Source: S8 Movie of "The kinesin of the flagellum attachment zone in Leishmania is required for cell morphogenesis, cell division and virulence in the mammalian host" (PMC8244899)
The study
The authors delete the two Leishmania mexicana copies of the kinesin gene FAZ7 (FAZ7A and FAZ7B) with CRISPR-Cas9 and compare the mutants with the parental line in culture, sand flies, macrophages and mice.

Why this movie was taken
It is from the motility assay and shows the parental line (L. mexicana Cas9 T7, FAZ7 genes intact), the reference for the knockouts. Live promastigotes, the flagellated insect stage, from culture at 5x10^6 cells/mL were placed between slide and coverslip and filmed in bright field with a 10x objective, 5 frames per second for 30 s; this file has 140 frames. Cells were tracked with the Fiji plugin TrackMate. Single panel, no fluorescent marker: dark objects on white, magenta circles (presumably detected cells) and coloured lines (swimming tracks). The paper does not explain the line colours; whole tracks appear to be drawn in both the first and last frames. No clock or scale bar is visible.

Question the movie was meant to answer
How do parental promastigotes swim, in speed and in directionality of their paths?

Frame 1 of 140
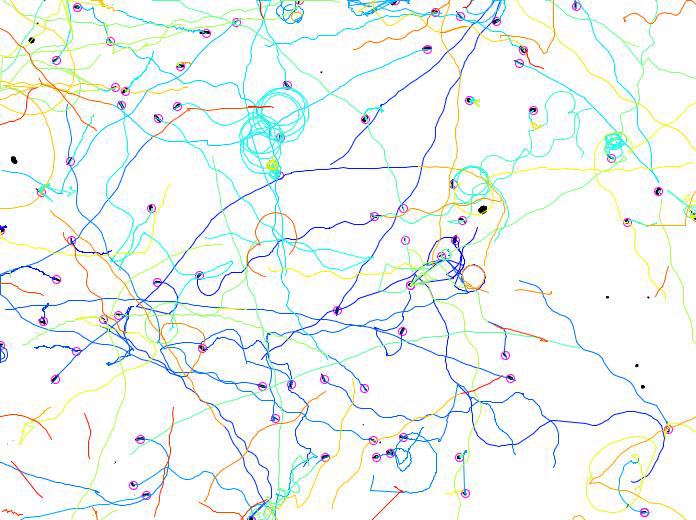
Leishmania mexicana promastigotes swim with a single flagellum at the front of a slender cell body. In work on this genus, symmetrical waves running from flagellar tip to base pull the cell along flagellum first, while asymmetric beats starting at the base turn it. The flagellum emerges from a membrane pocket, and the flagellum attachment zone (FAZ) ties it to the cell body in the pocket neck. The FAZ7 kinesins are intact here, so these parental cells set the reference for whether losing them alters speed or directionality.

At this first time point the population is dispersed, with several dozen detected cells, many of them short, elongated bodies pointing in different directions. One frame cannot show motion, and the flagellum is not resolved, but the pre-drawn tracks preview a mixed population. Many cells will make long, gently curving runs, often with a fine ripple that probably reflects the body rolling or swaying with each beat. Others will circle repeatedly, perhaps from a persistently asymmetric beat or from swimming close to glass, and some will stay within compact tangles, suggesting little net progress. The paths share no obvious common direction, which argues against bulk flow carrying the cells. Sharp zigzags where tracks crowd could be linking errors rather than turns.

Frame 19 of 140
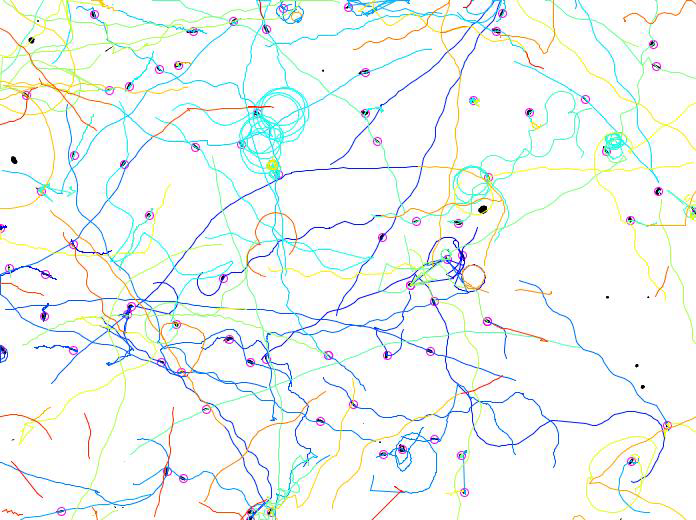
Over these roughly 3.6 s, fast runners keep up a steady pull, which probably reflects sustained tip-to-base waves, although the beat itself is unresolved. One cell near the centre runs smoothly for roughly ten body lengths, and others cover comparable distances in different directions, further evidence against bulk flow.

Turning takes at least three forms. A few promastigotes already circle: one toward the right nearly completes a tight lap, while another in the overlapping-loop region and a third beside the dark clump each sweep about half a lap, in opposite senses. Another sweeps through a U-turn more slowly than the straight runners but without stopping. A mild, sustained beat asymmetry or a bent flagellum could produce both patterns. A further cell runs, then nearly halts for the second half of the interval. That pause may mark a switch to base-originating beats that reorient the cell, though a stalled flagellum or contact with glass could look the same.

Some cells hardly leave their starting points, and a darker, bulkier object creeps only a few body lengths; it could be a dividing cell or a small cluster. Intact FAZ7 is thus compatible with a wide range of speeds, so comparison with the mutants needs population distributions.

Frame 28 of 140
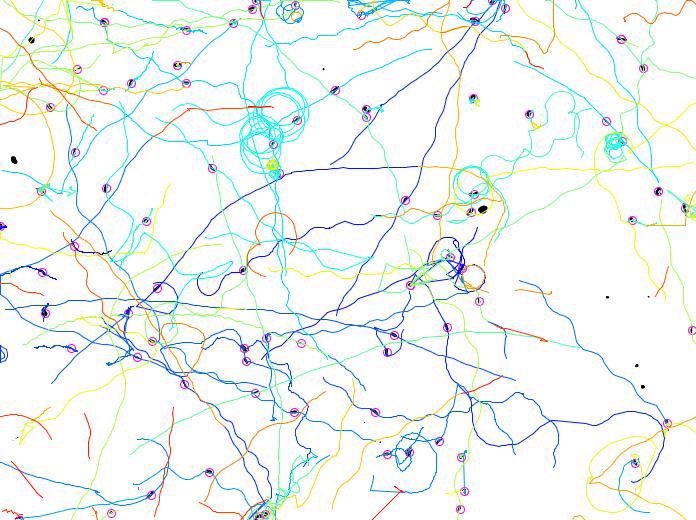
Circling promastigotes lose little or no speed compared with straight runners, which suggests that circling here is a steering state and not weak propulsion. Over about 1.8 s, two neighbouring cells in the overlapping-loop region travel along the near side of their loops, turning in the same sense; one was already on its loop and the other has just swung in from a wavy run. The newcomer's curved path is about as long as that of the straight runner in the centre, the other's about a fifth shorter. Their flagella therefore probably still generate strong thrust, with a persistent beat asymmetry, a curved body or drag from nearby glass bending the path. A third cell, beside the large dark clump, and a tightly circling cell toward the right both turn the opposite way, so handedness is not uniform; opposite glass surfaces or individual beat differences could explain that.

The cell leaving its U-turn straightens out, then slows, so speed and direction can change separately. Another swimmer closes in on a nearly stationary cell, which stays in place; fluid drift is thus unlikely to explain the swimmer's movement. For the FAZ7 comparison, these circlers show why speed and directionality must be scored separately.

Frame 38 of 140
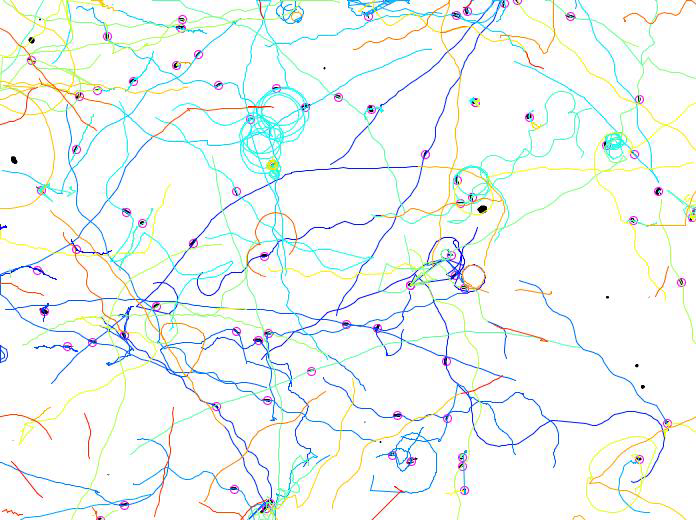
The two circling promastigotes hold the same turning sense, so their steering bias lasts through another 2 s of active swimming. The upper cell climbs the outside of its loop and crosses the top, about a third of a circle, along a path similar in length to the straight runners'. If it beats at 20 Hz or more, as reported for symmetric tip-to-base waves in *Leishmania* [PMC7595685, PMC6333917], it turns only a few degrees per beat. That fits a slight waveform bias, body curvature or glass drag better than a full switch to base-originating beats, which in other work rotates the cell [PMC7595685].

A straight swimmer approaches this circler's path two to three body lengths behind it and keeps its heading, so a local swirl of fluid is unlikely to drive the loops. Two neighbours lower in the field also part, one covering nearly twice the other's distance. Several other cells barely shift, so the mixture of running, circling and near-stationary states persists.

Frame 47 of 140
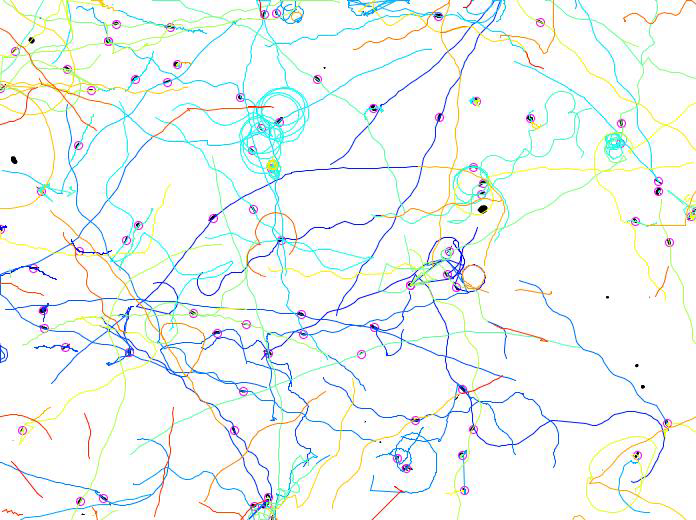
The two circling promastigotes keep their shared steering bias, each turning through about a third of a circle in 1.8 s. The lower cell covers less ground on a tighter loop, so the pair differ more in forward speed than in turning rate. A full lap would take roughly 5 to 6 s if this holds. A stable waveform bias, body curvature or nearby glass could sustain such turning; the unresolved beat cannot separate these. A straight swimmer cuts inside the upper loop and covers less distance than that loop's circler, again showing that looping is not weak propulsion.

Close encounters leave cells free to move independently. Left of centre, one promastigote swims down beside a slow neighbour, comes within about a body length, and moves on while the neighbour barely shifts. The two therefore show no lasting attachment and are unlikely to be daughters still joined after division. Long runners elsewhere keep their headings, so the mixed swimming behaviour of these FAZ7-intact cells persists.

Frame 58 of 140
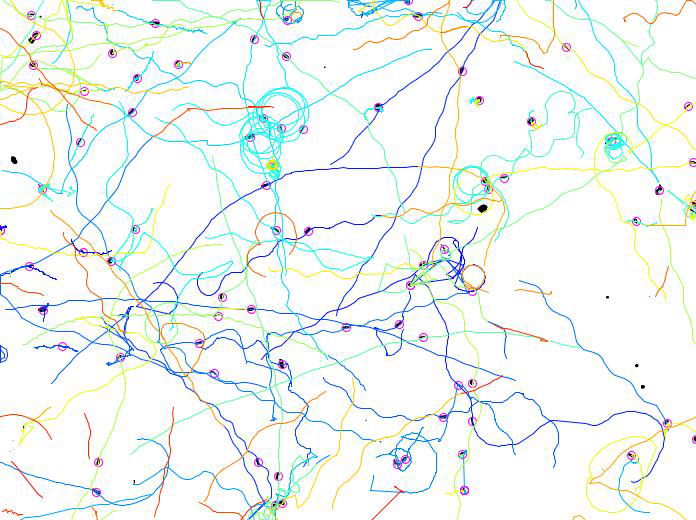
The two circling promastigotes keep the same turning sense for another 2.2 s, swinging under their loops and up the far side, roughly a third of a circle each. Added to the earlier arcs, this makes about one lap in 6 s, close to the predicted rate. The lower cell now covers nearly as much ground as the upper, so their speed difference was not fixed. A straight swimmer passes the upper circler in the opposite direction, about a body length away, and neither turns back, so each probably follows its own beat and shape.

Elsewhere, speed and heading again change independently. Left of the loops, one cell swims down past a nearly stationary neighbour, then almost halts within about 1.2 s, perhaps through a change of beat or glass contact. Above it, another bends its course by about 35 degrees without slowing, more like mild steering than a stop-and-reorient turn. The central runner advances steadily throughout.

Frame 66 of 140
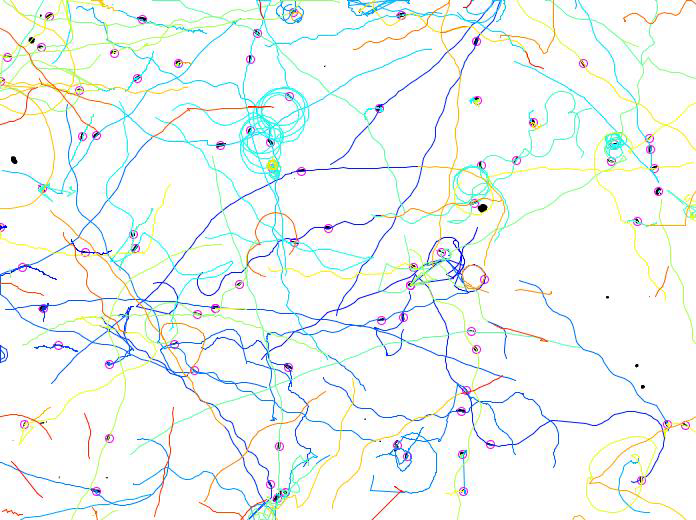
The two circling promastigotes carry the same steering bias into another lap, each turning through about a quarter to a third of a circle in 1.6 s. The upper climbs the outer side and crosses the top while the lower comes over its own loop. A neighbour leaves the loop region on a fairly straight path, which weakens a fluid swirl as their cause. Near the dark tangle, another cell turns the same way on a much tighter circle, covering roughly half the upper circler's distance at a similar turning rate. Loop size here therefore follows swimming speed as well as steering.

Propulsion also switches on a sub-second scale. Right of centre, one cell advances, then stops within about 0.8 s and stays put as a nearby promastigote runs steadily past six body lengths. Left of centre, a nearly stationary cell speeds up in the second half. Beat changes or brief glass contact could explain both. Low-speed tracks can thus include paused, motor-competent parental cells.

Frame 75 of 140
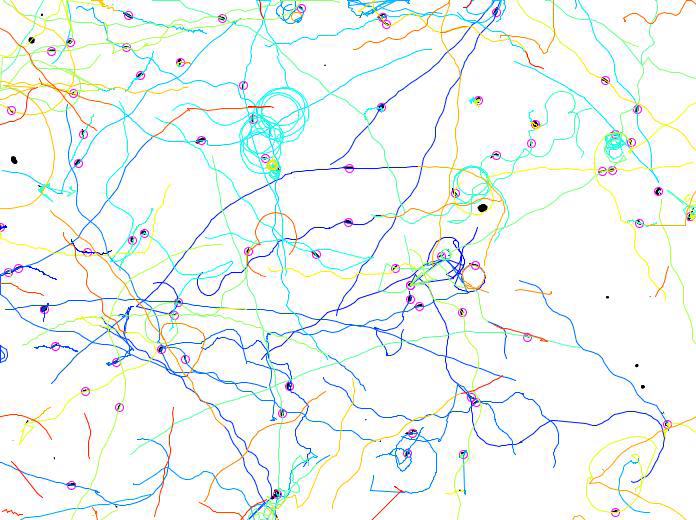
Steering is flexible in some parental promastigotes. Two neighbours swim slowly along winding paths upper right of the dark clump, and the leading one switches from a sideways to an upward heading in about 0.6 s without a clear stop. The flagellum may briefly change its beat bias; glass contact or body roll could also redirect the cell. Each advances less than half as far as the central runner, so slow swimming here is still active.

By contrast, steering persists in the circlers. The upper member of the original pair rounds to the near side of its loop, the cell on the tight circle turns the same way through about a quarter lap, and the cell beside the clump still curves oppositely.

Lower in the field, two swimmers meet, nearly overlap for about half a second, then separate. They show no lasting adhesion, though tracking could swap their identities. Nearby, two runners diverge at about right angles, again arguing against a shared current.

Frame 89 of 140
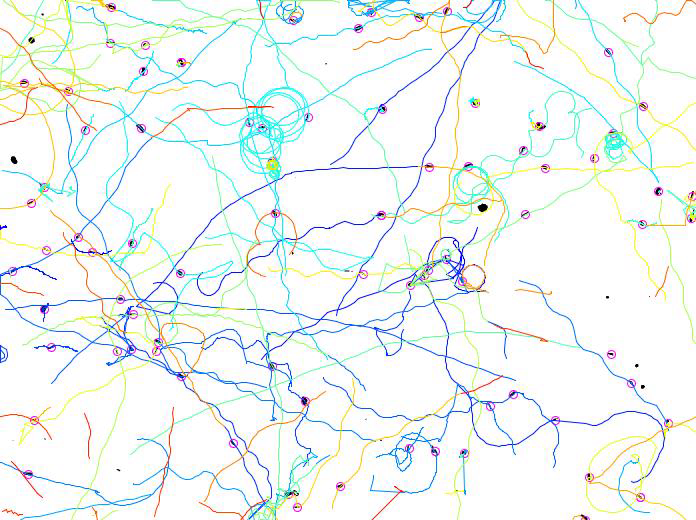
Steering bias persists in the circling promastigotes over these 2.8 s while their speeds differ. The original pair appear to complete about another half lap each, keeping their roughly 6 s period. Near the dark tangle, the tight circler covers only about a third of a lap, so it now falls behind them. It swims about a fifth more slowly than before while holding a similar radius, as could happen if a fixed body or flagellar curvature, or nearby glass, sets the path while thrust sets the pace. The cell beside the clump keeps its opposite turning sense.

Two promastigotes that began nearly side by side near the right-hand loops swim apart on diverging paths, while the central runner heads toward them, so each cell propels itself. The leading winding swimmer reaches a nearly stationary, bulkier cell and is no longer separately resolved for about the last half second. This could be brief adhesion or simple overlap. Its follower keeps advancing slowly and bends upward after it.

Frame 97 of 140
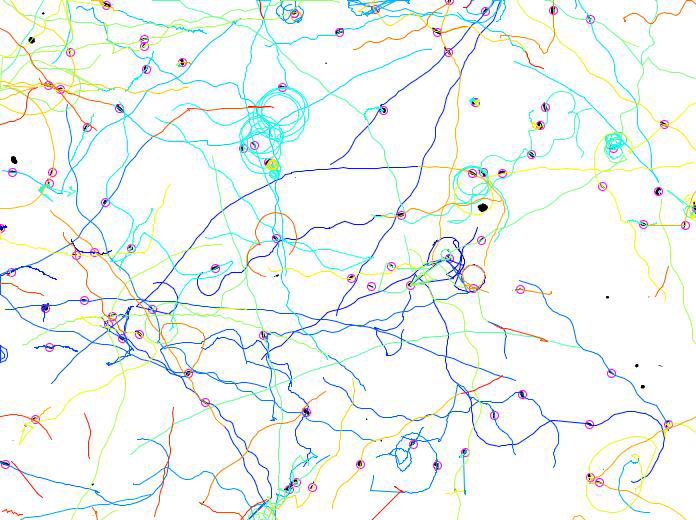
The leading winding promastigote reappears beside the bulkier cell within about 0.6 s and swims steadily upward at roughly half the central runner's pace. Contact or overlap was therefore brief, with no lasting adhesion or loss of propulsion. Its follower instead almost halts for about 1 s, then creeps off on a new heading, possibly after a change of beat or contact with glass.

Two fast promastigotes, the central runner and one from the right, approach each other head-on at similar speeds. Between them the circler beside the clump advances only about a third as far, still turning in its own sense. Opposed motion in so small an area shows that each cell drives itself. The original circling pair continue through about a quarter lap, near their 6 s period.

A swimmer leaving the dark tangle keeps going while detection lapses briefly, so its run seems split into two tracks. Such breaks could shorten measured paths and affect directionality, without any change in the flagellum.

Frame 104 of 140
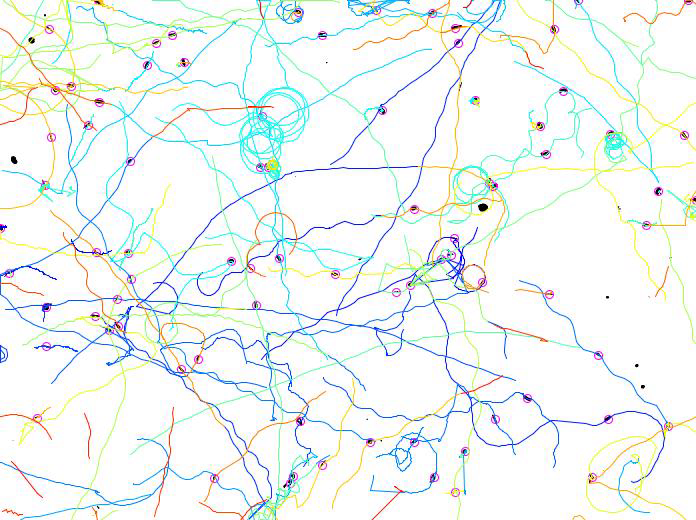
When promastigotes meet, their forward progress can be interrupted. The two head-on runners reach the opposite-sense circler beside the clump, and within about 0.8 s the three are no longer clearly separate. At their earlier pace the runners should have passed through, yet neither visibly emerges. Entangled flagella or transient adhesion could be holding them, though slowing while overlapped or at different depths could look the same. Elsewhere, left of the loops, a swimmer pulls away from a slow neighbour and keeps going, so proximity alone does not stop propulsion.

Steady drive continues in other cells: one runner left of the loops climbs at a nearly constant pace, and the original circling pair each cover about another quarter lap. The winding follower that had almost halted now creeps forward again, so its motor was paused or redirected rather than lost.

Below the loops, a steadily moving cell is detected only partway through its run, another way that tracking can shorten measured paths.

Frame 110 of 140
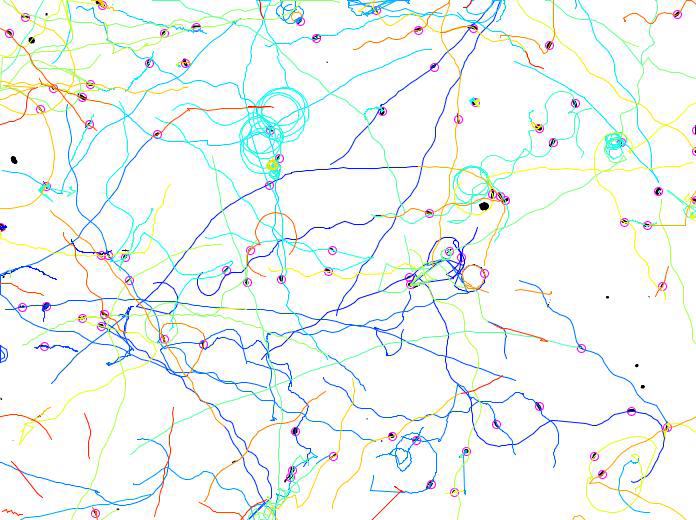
The crowded cells beside the dark clump regain some independence. Within 1.2 s the two runners and the opposite-sense circler can be distinguished again, strung out about a body length apart. One, probably the circler, stands clear on the side nearer the clump, but the other two lie end to end and still seem to touch, so adhesion or entangled flagella remain possible for them. All creep only about two body lengths, less than half the distance of the runner left of the loops. Contact or a change of beat may have slowed them, and overlap could have exchanged their identities.

In the left-hand group, one swimmer pulls away from a nearly stationary cell while another approaches from the opposite side. The stationary cell barely shifts, which again points to self-propulsion and not shared flow.

One circler loses pace. The upper cell comes down the left side of its loop for about 0.6 s, then nearly stalls, while the lower cell continues round in the same sense. A third cell heads down and out of the region. Steady circling can therefore be interrupted by a loss of thrust, though crowding makes identities uncertain.

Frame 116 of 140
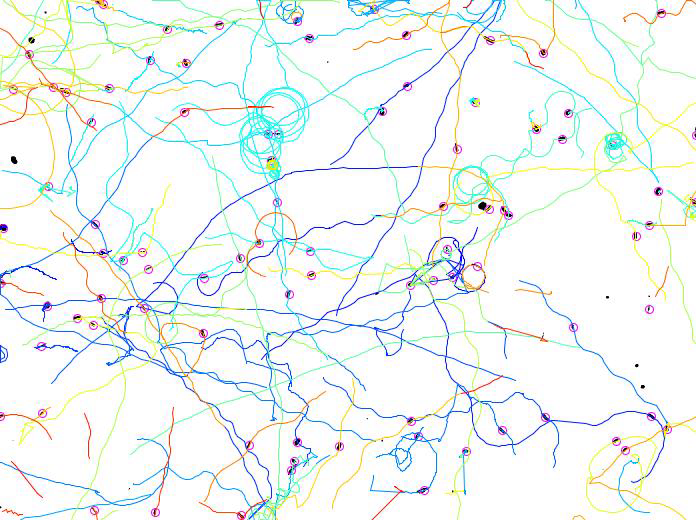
Propulsion starts and stops over fractions of a second in these parental promastigotes. In the left-hand group, one cell pulls about two body lengths away from a slow neighbour in roughly 0.8 s, then stops. Its flagellum may pause or change beat mode, although glass contact could also hold it. Next to this cell, a swimmer peels upward from a nearly stationary cell and keeps going, so another close encounter ends without visible attachment.

In the loop region, the stalled cell stays almost in place while another climbs toward it, bends slightly and slows as they overlap. They are side by side at the end, too soon to tell passing from contact.

The three crowded cells beside the clump still creep about two body lengths. One heads round the clump, probably the circler because it turns in that cell's original sense; its steering bias thus appears to survive the encounter. The other two move down end to end without parting, which suggests contact or entangled flagella. At lower right, two swimmers advance in parallel past a cell that barely moves, so their shared heading need not reflect a current.

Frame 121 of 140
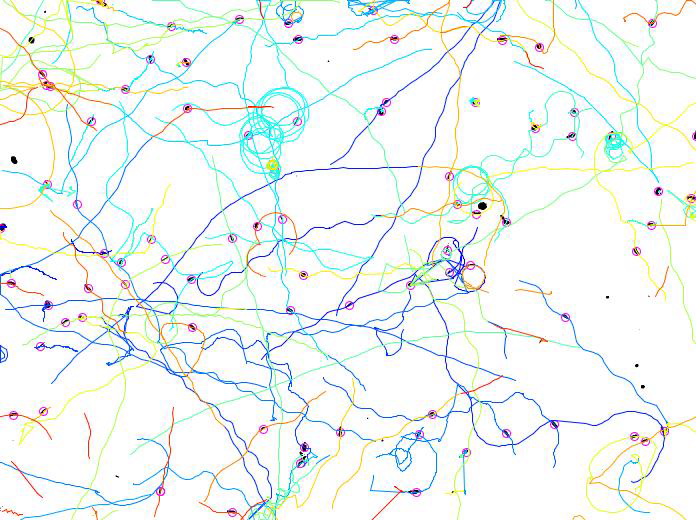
The circling promastigotes regain thrust without losing their steering bias. The two cells side by side in the loop region separate within 1 s, one entering the upper loop and the other crossing the top of the lower, both in the original turning sense. This favours passing or brief contact over lasting adhesion. If the stalled cell is one of them, its flagellum or attachment to glass changed only temporarily, while its waveform bias or body shape probably persisted; the encounter leaves identities uncertain.

A similar restart occurs in the left-hand group, where one cell barely advances for about 0.4 s, then accelerates upward as its neighbour moves steadily away. Propulsion thus remains available after slow phases.

Beside the clump, one cell continues round it while the other two creep together and end as a single detection, so prolonged contact between that pair remains possible. Above and left of the clump, a fast runner closes on a nearly stationary cell, which stays put, again indicating self-propulsion.

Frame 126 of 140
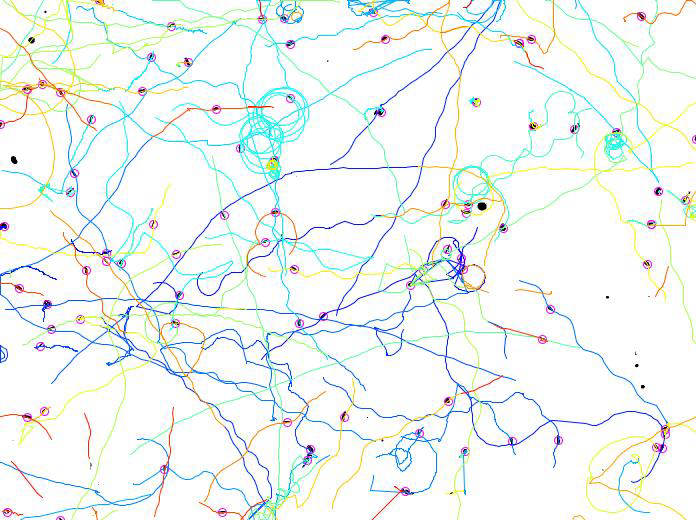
Propulsion can restart abruptly in these FAZ7-intact cells. Left of the loops, a promastigote that was almost still at the start accelerates within about 0.4 s and swims steadily toward the loops, so its flagellum probably resumed pulling waves. In the left-hand group, another lingers for about 0.6 s, then darts nearly three body lengths in 0.4 s, about twice the pace of the fastest runners. Release of a cell held at the glass is a likelier cause there than a simple restart, though detection lapses during the dart and a second cell cannot be excluded.

Encounters differ in outcome. Three crowded cells at upper left spread apart within 1 s, arguing against firm attachment there. By contrast, the fast runner above and left of the clump slows sharply as it reaches the stationary cell, and the two end unresolved. At its earlier pace it should have passed, so brief contact or a change of beat is plausible. The pair beside the clump remains merged. Toward the right, two slow swimmers also converge and overlap, too recently to judge adhesion.

The circlers keep their turning sense, but the upper covers about a quarter lap while the lower lags, so thrust still varies while steering bias persists.

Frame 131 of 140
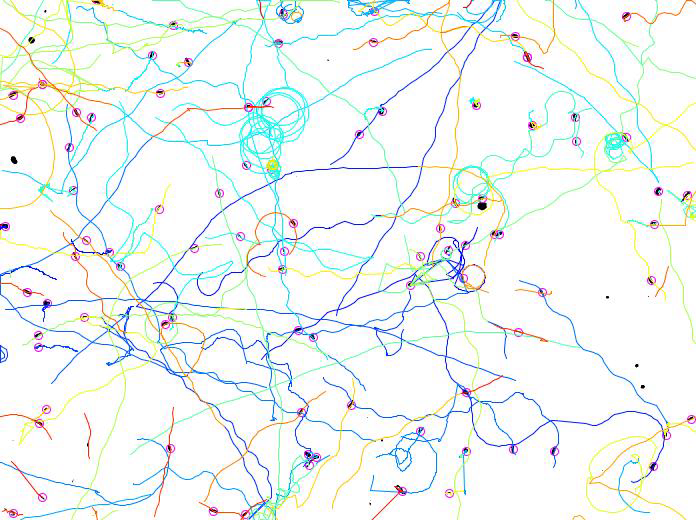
Most encounters that looked unresolved now end in separation, so close contact in these parental promastigotes seems mostly brief. The fast runner above and left of the clump emerges from beside the stationary cell within about 0.6 s and continues on its earlier heading, while the other stays put. It had slowed sharply there, so contact or a short change of beat remains plausible, but lasting adhesion does not. The two slow swimmers that converged toward the right also draw apart. Beside the clump, a swimmer that came in from the left passes the opposite-sense circler and moves on along the clump's upper edge, while the circler turns up the other way.

The exception is the pair beyond the clump. Its two cells stay merged for most of this second, then lie side by side, still touching and creeping together, so lasting adhesion or entangled flagella are plausible for them.

Contact is not even needed to explain every overlap: near the middle of the field, two oppositely directed swimmers cross closely and both keep going, perhaps at different depths.

The original circlers hold their turning sense. The upper crosses the top of its loop, about a sixth of a lap in 1 s, in line with its 6 s period, while the lower still lags.

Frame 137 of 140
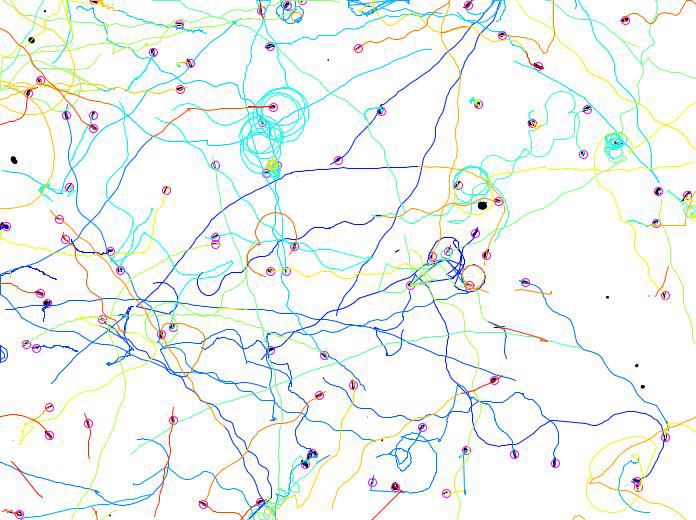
Close encounters mostly leave propulsion recoverable in these FAZ7-intact promastigotes. Above and left of the clump, the runner that slowed beside the stationary cell swims away along its original heading for 1.2 s at a pace matching the fastest cells, while the other stays in place. The flagellum therefore recovered full thrust, whether it had changed beat or briefly touched its neighbour. The oppositely directed pair that crossed near the middle also keep parting, and the two slow swimmers toward the right separate further. The touching pair beyond the clump instead moves off as one elongated body, picking up speed, which favours real attachment or entanglement over chance overlap.

New encounters vary: at upper left, one promastigote swims past a slow neighbour, then almost stops just beyond it. Left of centre, two others approach head-on without obvious slowing, ending side by side, too recently to tell passing from contact.

The upper circler descends the far side of its loop, about a fifth of a lap, on its 6 s pace. A straight swimmer enters that loop, crosses close to the circler without being deflected, then slows and stops inside it. Running and circling thus continue independently there, again favouring cell-specific steering over a fluid swirl.

